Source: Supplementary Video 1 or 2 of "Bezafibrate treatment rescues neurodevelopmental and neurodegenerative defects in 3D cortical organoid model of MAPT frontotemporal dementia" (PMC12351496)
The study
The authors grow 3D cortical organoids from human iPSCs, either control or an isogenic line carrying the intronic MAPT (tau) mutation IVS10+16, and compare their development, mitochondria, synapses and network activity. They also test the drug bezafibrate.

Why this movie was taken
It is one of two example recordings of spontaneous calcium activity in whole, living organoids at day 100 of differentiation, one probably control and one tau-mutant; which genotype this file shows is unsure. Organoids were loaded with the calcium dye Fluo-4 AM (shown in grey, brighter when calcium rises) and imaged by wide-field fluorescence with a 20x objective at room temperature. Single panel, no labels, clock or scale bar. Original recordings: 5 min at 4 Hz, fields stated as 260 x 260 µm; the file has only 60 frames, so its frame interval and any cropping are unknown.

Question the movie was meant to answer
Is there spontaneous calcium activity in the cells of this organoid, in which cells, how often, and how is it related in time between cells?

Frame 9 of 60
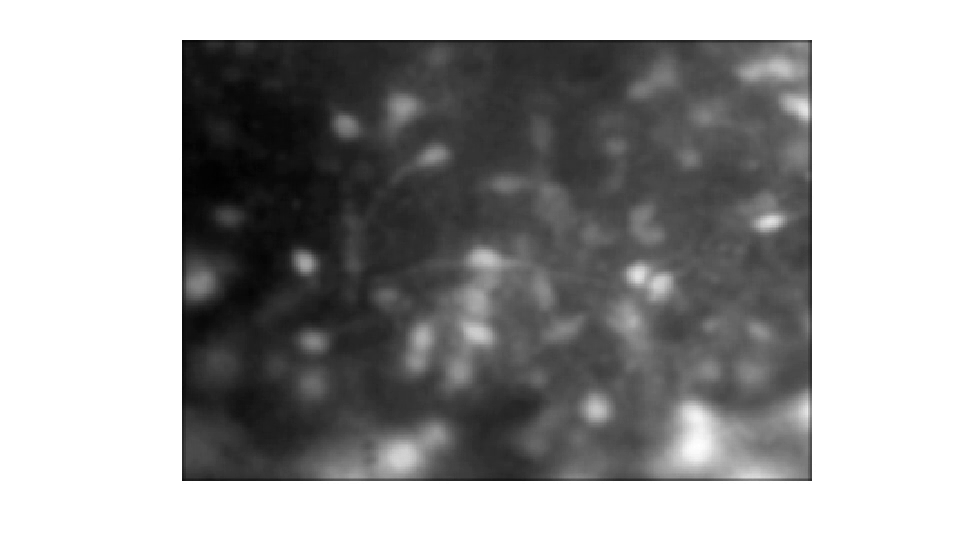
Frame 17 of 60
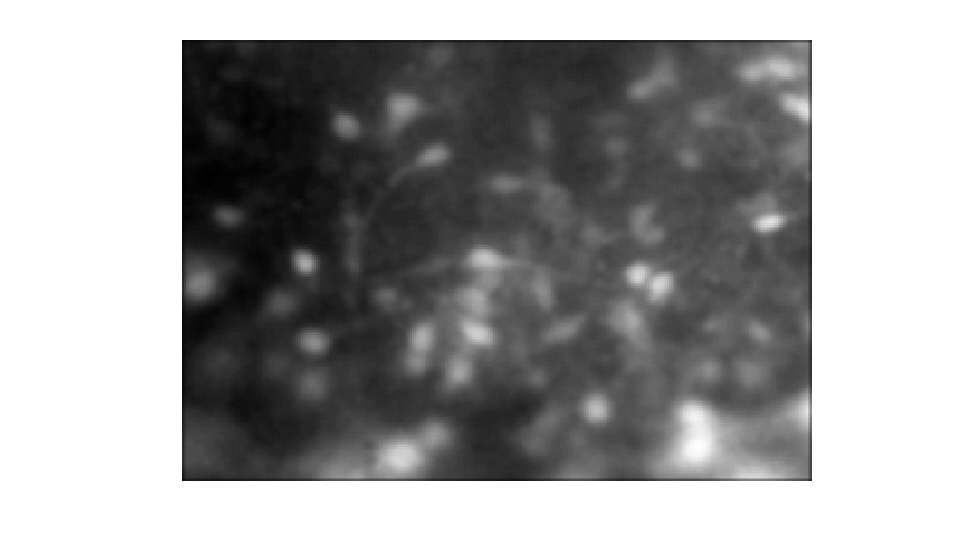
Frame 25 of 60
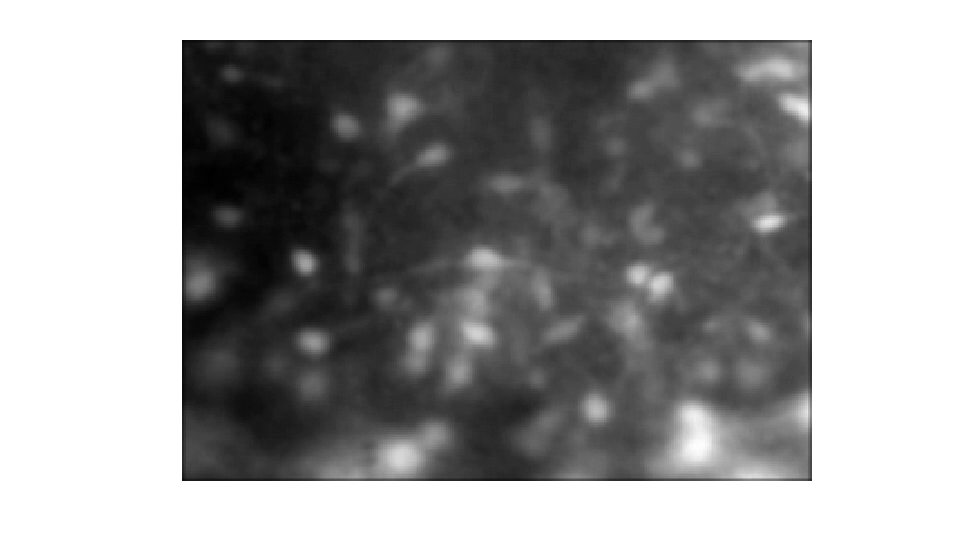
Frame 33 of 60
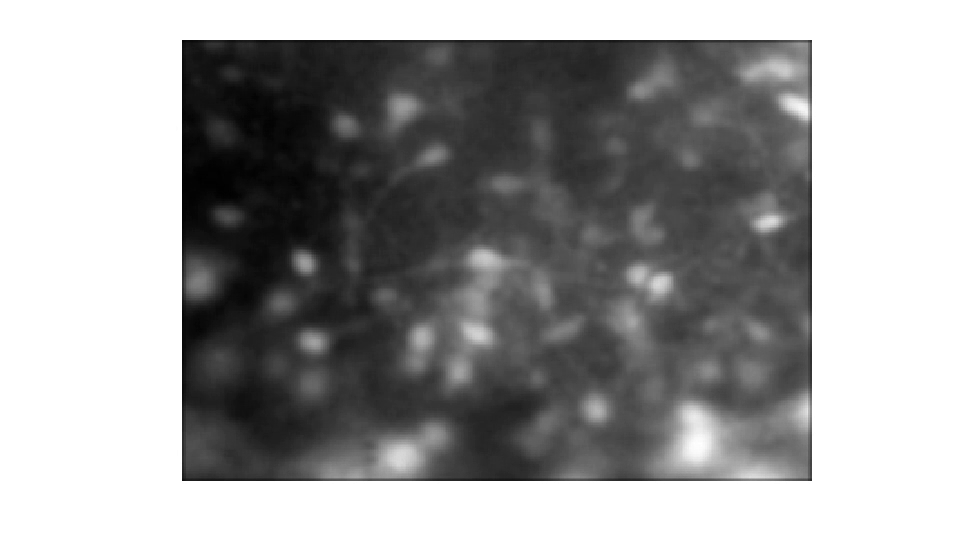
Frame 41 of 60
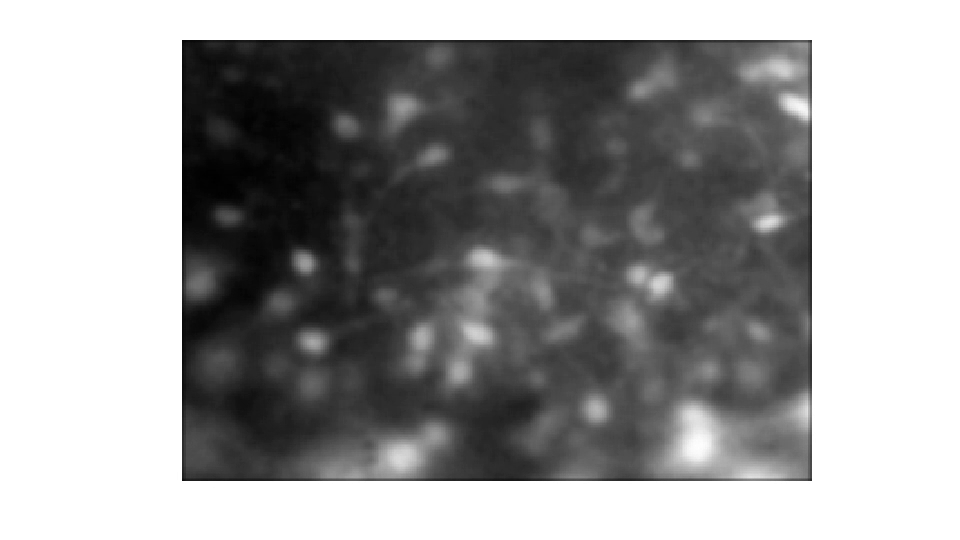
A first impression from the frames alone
Scattered onsets may hide a common rhythm of about 9-10 frames. The notes place most of the first cell's rises near frames 3-5, 14-15, 25, 35, 44 and 53, close to one every ten frames, with one extra lift at 8. Other sites recur in the same windows: the process spot at 34, 44 and 53; the margin soma at 4, 45 and 54; the upper-right neuron at 34 and 53; the elongated soma near 5, 14, 24 and 34. The notes call the activity staggered and treat each grouping alone, but the groupings themselves look evenly spaced. Inference: a small ensemble could share a slow drive (a weak network rhythm or a pacemaker cell) without recruiting the field, as in early cortical tissue before full network bursts. The pattern was found after the fact in approximate onset times. The outer-edge soma fires too often to count as evidence, and an excitation-light ripple or a regular video key frame could mimic it.

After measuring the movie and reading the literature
Cells pulse separately; no shared rhythm shown
In this short recording of a human mini-brain, several nerve-like cells flash repeatedly, but only one of the eight busiest is clearly rhythmic, at about every five frames, and the ten-frame beat that five sites seemed to share is no better than one expects from picking out the best-matching cells.

The reader noticed that calcium rises in several cells of a day-100 organoid seem to fall every nine to ten frames, and suggested a small group sharing a slow drive. What could decide this, the full recording and coupling or receptor blockers, is not available here. The corrected tests I could run came out against the idea.

The rises are real. Forty-three sites brighten locally, and the reported onset frames are mostly right. The field matches the paper's control image by eye. But the ten-frame pattern is strong in one cell only: the isolated soma rises in six of six expected windows, with one extra. The process spot and margin soma hit three of six, the upper-right neuron two; the elongated soma hits five but fires off the beat three times.

Only 8 of 43 sites fire often enough to judge regularity. Four have intervals more even than chance before correction, at mean spacings of 5.0, 6.7, 8.0 and 12.8 frames. After correction for eight cells just one remains, the left-edge soma the reader had set aside, firing about every five frames. The first cell becomes borderline at 0.09.

Do the named sites share a beat? Taken alone they coincide more than shifted copies (p 0.006-0.012), though not at exact-frame precision. They fit a half period of 4.9 frames even better, and rank first of 70 four-cell sets there. But they were chosen because they coincided; allowing for that, p is 0.58 for coincidence, 0.69 for the ten-frame beat and 0.47 for its half. The 38 other sites show no excess (p 0.20), and first-cell onsets do not predict the non-reader cells. One permissive setting gave p 0.014 for all strong cells, but 0.385 once the reader's sites were removed. Planted rhythms are usually recovered with strong cells, less so in the loosest set. A group of three to five cells cannot be excluded.

Light ripple is unlikely: the field lifts at 34 and 53 but drops at 44, with no lag-ten peak. The mutant movie is too quiet to test the idea.

The paper plots a repetitive single-cell trace and low synchronicity. Unsynchronised individual activity in intact organoids of similar age was already described (PMC6739638). What is seen is mostly uncoordinated activity in one field; what sets each cell's tempo is untested, and the frame interval is unknown.

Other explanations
1. Small ensemble sharing a slow drive. Seen, for: hits near 34, 44 and 53 in several named sites, and diffuse signal around the process spot and upper-right neuron at 33-34. Seen, against: only the first cell and elongated soma recur through the first half; off-beat rises; no spread to other cells; corrected p 0.47-0.69 with 8 cells, a set so small that the test has limited power. About 20%. 
2. Excitation-light ripple or video key frames. For: field-wide lifts at 34 and 53. Against: drop at 44, no lag-10 peak, cell-shaped rises after median subtraction, no ten-frame pattern in frame-difference size. Key frames could not be read. About 3%. 
3. A local subgroup at other times: the best-coinciding sets of all 22 cells with two or more rises fire at 26-28, off the ten-frame grid (p 0.013-0.043), but field coactivity at 28 gives p 0.11-0.65 and best sets among the 8 busiest cells p 0.24-0.51. Can coexist with the best explanation.

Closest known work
PMC6739638 (opened, passages) is nearest: intact human cerebral organoids at days 76-104, Fluo-4, spontaneous individual activity with little synchrony (mean correlation 0.06-0.17). Same: age, dye, unsynchronised cells. Differs: two-photon, no tau comparison, tempo regularity not seen in passages read. 
PMC12351496 (opened, source): same field, repeated transients, low synchronicity. 
PMC5845705 (opened, passages): 2D human stem-cell networks, asynchronous before becoming synchronous, with GABA and gap-junction tests. 
PMC4877528 (abstract only): review; early neocortical activity synchronised in small groups by electrical coupling, the kind proposed. 
PMC7581002 (abstract only): cortical spheroids with highly synchronised rhythmic calcium oscillations. 
Left as new: nothing firm; one cell with a steady five-frame tempo in one field.

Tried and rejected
Raw named-site coincidence (p 0.006-0.012) was rejected as evidence because it fails correction for cell choice. The first correction over all 22 cells (reader set ranks 239 of 7,315, about 105 expected) may be too harsh because cells with two rises give extreme scores, so it was repeated with cells having at least four (8 cells) or three (12 cells) rises: corrected p 0.47-0.69 and 0.98 for the four testable sites. The upper-right neuron could not enter this repeat. The p 0.014 for all strong cells was rejected because the sites other than the reader's give 0.385 at that setting. My earlier view that the first cell is rhythmic was narrowed: it fails correction (0.09). Positive control: five planted cells found in 60 of 60 in all settings; four cells with 30% missed beats found in 70-100 of 100 with strong-cell sets but 15 of 100 in the loosest set, whose null is uninformative. Eighteen negative-going sites against 43 rising mean that faint sites may be decays or noise. Decay times (tau mostly 3-7 frames, one 36) did not settle the frame interval.

